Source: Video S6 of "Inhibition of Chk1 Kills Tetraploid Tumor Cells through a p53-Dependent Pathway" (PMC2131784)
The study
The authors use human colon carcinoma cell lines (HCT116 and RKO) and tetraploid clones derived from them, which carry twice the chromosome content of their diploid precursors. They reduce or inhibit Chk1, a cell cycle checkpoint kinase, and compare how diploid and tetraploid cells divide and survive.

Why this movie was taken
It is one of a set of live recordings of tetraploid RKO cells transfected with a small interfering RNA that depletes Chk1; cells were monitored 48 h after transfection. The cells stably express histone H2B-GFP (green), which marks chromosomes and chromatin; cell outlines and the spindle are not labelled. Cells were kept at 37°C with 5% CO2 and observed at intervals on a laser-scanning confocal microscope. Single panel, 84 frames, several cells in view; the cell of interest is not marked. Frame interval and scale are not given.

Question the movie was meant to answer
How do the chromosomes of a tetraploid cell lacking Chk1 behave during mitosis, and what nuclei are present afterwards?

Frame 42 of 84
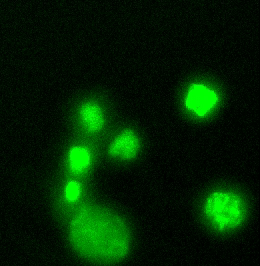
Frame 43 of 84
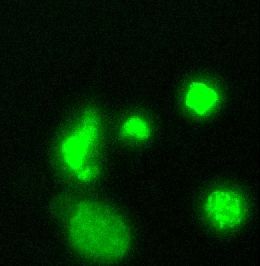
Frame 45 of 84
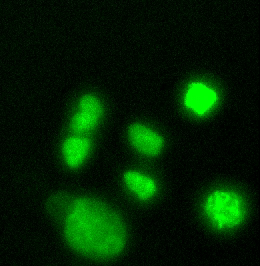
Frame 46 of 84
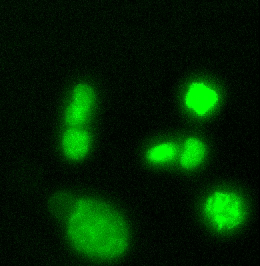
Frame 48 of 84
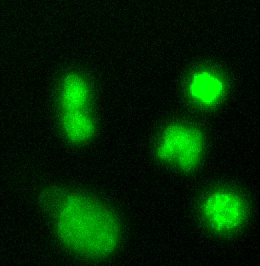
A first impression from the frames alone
Multipolar chromosome separation ends in two pairs of nuclei, probably two binucleate daughters. Frames: four chromatin bodies are distinguishable at frame 42. From about frame 45 they travel as two pairs that part and rejoin internally but keep the same partners, even at frame 57 when all four lie almost evenly in a row. Known: multipolar anaphase can be followed by failure of some cleavage furrows. Inference: chromosomes were sorted by more than two poles, but only one furrow lasted. The cell would enter two cycles as binucleate cells with mixed chromosome sets, instead of giving three or four small daughters.

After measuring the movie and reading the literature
Four-way chromosome split leaves two nuclear pairs
In one filmed cancer cell with doubled chromosomes and depleted Chk1, the chromosomes split into about four masses that then moved as two lasting pairs, which suggests, but without a marked cell outline does not prove, two cells with two nuclei each.

The test that would settle this finding, a view of the cell outlines, cannot be made: only chromatin is labelled. What follows concerns one cell.

Its metaphase plate becomes V-shaped by frame 34. After violent movement and loss of focus, four chromatin bodies can be seen at frames 40 and 42. From frame 44 they form two groups. Each group keeps a constant H2B-GFP signal (about 275 and 250 thousand units); lobes within a group stay 18-38 px apart after frame 46, while group centres range from 51 to 111 px apart. At frames 57-59 all four line up with the middle gap barely larger than the inner gaps, then part unchanged. The right group opens into two clear nuclei at frames 45 and 74 and closes again. So the pairing is real. Some measurements limit it: the left group never fully opens, the dip between lobes often vanishes, the right group ends three-lobed, and the summed signal exceeds the mother's by 8-15%.

Independent wandering makes one tetranucleate cell very unlikely. Persistent overlap speaks against four cells, since three daughters in Video S7 stay apart; yet there a daughter also overlaps an unrelated nucleus for some frames, so closeness is not proof. Better support is Video S1, with transmitted light: one round cell appears to yield four nuclei, two sharing an outline from frame 8 and the others by frames 14-16. The second pair seemed first to lie in separate outlines, which suggests furrow regression or re-fusion in that cell; in S6 this is unknown. That cell was untreated, so Chk1 loss is not needed. In all, 2 of 3 multipolar-looking divisions seen end as two pairs; S7 does not. Pole number, mixed chromosome sets, and a next cycle are untested.

The paper prints this cell in Fig. 2B row III, four bodies at 115 min, and plots its class as binucleate formation after an abnormal plate. It states neither the four-way split nor two pairs, and its caption says 'one single binucleated cell', which fits the film poorly. Elsewhere, an asbestos study filmed a multipolar anaphase with four daughters that merged into two, and H2B-GFP imaging showed four nuclei from a tripolar metaphase. This is therefore a further example of a known outcome. What remains is a doubt about the caption count and a probable second example without treatment.

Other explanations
(a) Bipolar division with each daughter nucleus lobed or fragmented rather than binucleate: about 14%. For: left pair never opens fully; right group three-lobed at the end; near-equal signal per group. Against: four bodies at frames 40 and 42 and full gaps in the right pair at frames 45 and 74. (b) Three or four separate cells staying in sister contact: about 9%. For: no membrane marker; right pair opens to 45 px; unrelated nuclei overlap for a time in Video S7. Against: no partner is lost over about 40 frames, while in Video S7 the three daughters (1 of 1 such division) stay about 60-100 px apart. Scale of the two movies is not stated, so this comparison is approximate. (c) One cell with four nuclei, or the caption's 'one single binucleated cell': about 2%. Against: groups part to 111 px and move independently. (d) Splice, drift or focus artefact: not for frames 44-84; arrested neighbours keep steady position and signal (about 215 and 245 k). Focus loss does affect frames 37-43.

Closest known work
Nearest: PMC3071733 (opened): tubulin-GFP imaging of chrysotile-treated lung cancer cells; a cell entered anaphase making four daughters that merged during telophase and formed only two, linked by one midbody; two of three daughters could also fuse. Same: multipolar separation ending in two cells. Differs: cell type, asbestos, tubulin marker. Left as new: only a further example, in tetraploid RKO cells, and a correction of the caption count. PMC2289843 (opened in part): H2B-GFP HEK293 tripolar metaphase giving four daughter nuclei by two successive segregation events, near-random chromosome distribution; the passages returned do not describe two pairs. PMC3208627 (opened in part): multipolar mitosis of tetraploid HCT116 cells; passages read do not describe paired daughters. PMC6721694 (opened in part): multipolar division and cytokinesis failure after heat; not this outcome in passages read. A 2010 paper on trisomy from multipolar mitosis with incomplete cytokinesis is recalled but was not found, so only a lead.

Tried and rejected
Four-component mixture tracking and nearest-seed tracking swapped or lost nuclei; replaced by a two-step split into groups, then lobes. That two-means step pushes lobe shares towards equality and always returns two lobes, so neither equal quarters nor exactly two nuclei per group is claimed from it. Low-level haze as a cell outline rejected. Tracing bodies from frame 37 to 44 rejected because of focus jumps. Claim that the 2+2 outcome divides DNA equally dropped as untested.

